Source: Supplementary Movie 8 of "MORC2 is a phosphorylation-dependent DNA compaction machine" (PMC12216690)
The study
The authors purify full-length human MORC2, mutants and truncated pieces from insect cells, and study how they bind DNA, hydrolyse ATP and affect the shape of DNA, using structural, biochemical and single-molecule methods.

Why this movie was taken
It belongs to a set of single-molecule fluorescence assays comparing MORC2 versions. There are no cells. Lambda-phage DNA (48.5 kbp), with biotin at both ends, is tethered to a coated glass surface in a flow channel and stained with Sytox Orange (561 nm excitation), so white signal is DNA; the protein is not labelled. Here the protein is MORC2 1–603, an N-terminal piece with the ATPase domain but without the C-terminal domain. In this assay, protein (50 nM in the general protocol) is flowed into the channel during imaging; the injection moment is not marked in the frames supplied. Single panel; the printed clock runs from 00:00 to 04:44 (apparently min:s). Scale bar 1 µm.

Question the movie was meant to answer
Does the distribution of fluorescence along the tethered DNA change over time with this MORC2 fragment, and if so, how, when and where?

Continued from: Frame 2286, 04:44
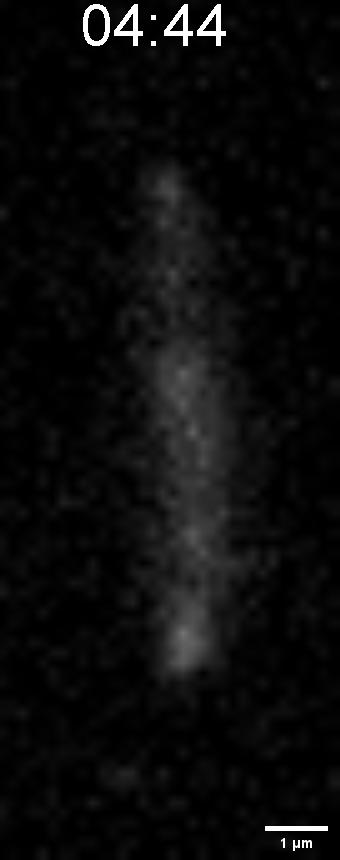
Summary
A lambda DNA molecule tethered at both ends carries spare contour that thermal motion constantly redistributes; a protein that bridges DNA could trap that slack in a dense cluster. Here the DNA starts open and flexible (00:00–00:04). Within the clock second 00:04 a saturated, Sytox-rich body appears at the upper tether, and by 00:05 it lies beyond that tether while the strand straightens and loses about half its signal. Axial flow, probably the injection, most likely swept slack past the downstream anchor: the end gains what the strand loses, and the strand sways least near the lower, upstream tether. The pool holds 40–50% of the signal for about a minute without growing, then empties back into the strand within two to three seconds from 01:03. From 01:07 to 04:44 the DNA is again an open chain whose middle bends, blurs and recovers within seconds, with its ends still about 8 µm apart. A diffuse stained body passes at 03:30–03:38 and leaves no visible deposit. MORC2 1–603 is unlabelled, so whether it binds remains unknown, but it leaves the DNA visibly mobile.

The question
Yes, the distribution changes, but not as lasting or progressive compaction. The one large change is at the upper tether, from 00:04 to about 01:03. It appears abruptly, shows no growth and reverses (00:00, 00:05, 01:18). Later changes are brief bunching, mostly mid-strand and near the lower tip, including at 02:54 and 04:44.

The paper's companion movies help. A pool forms at the same end with wild-type MORC2, S87A and the C-terminal fragment, so it is not specific to 1–603. In the wild-type example the released slack condenses into a compact spot within the strand from about 00:33 and stays there; here it does not, nor does it in the 604–1,032 example. Each is one molecule, so neither half alone compacting DNA is a suggestion, not a rate. The movie does not show when protein arrived or whether it bound, and a buffer-only control is missing.

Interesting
First, the upper-end body is a built-in flow test. Pooled slack is released when the pull ends unless something holds it, and MORC2 1–603 does not. Weak bridges that opened at once remain possible; confidence in flow is high. Logging pump times, injecting buffer alone and reversing flow would test this: a flow pool should switch ends.

Second, Sytox signal falls by nearly half between about 00:15 and 00:25, then only slowly, and the stuck speck dims too. That timing favours dye loss as injected solution arrives over steady bleaching; displacement of dye by bound protein is possible. Confidence in the dimming is high, in its cause moderate at best. Matched buffer injections with and without Sytox, and labelled MORC2 1–603, would separate these.

Third, the fragment may bind too little. Bulk assays give it an apparent Kd of about 450 nM, with the stronger DNA-binding region in the missing C-terminal part (PMC11879086), against 50 nM in the general protocol. Repeating the assay at 0.5–1 µM would separate weak binding from an inability to compact. The recurring brightening 3.4–4 µm above the lower tether is probably not a contact: it lies at a lighting boundary fixed in the field.

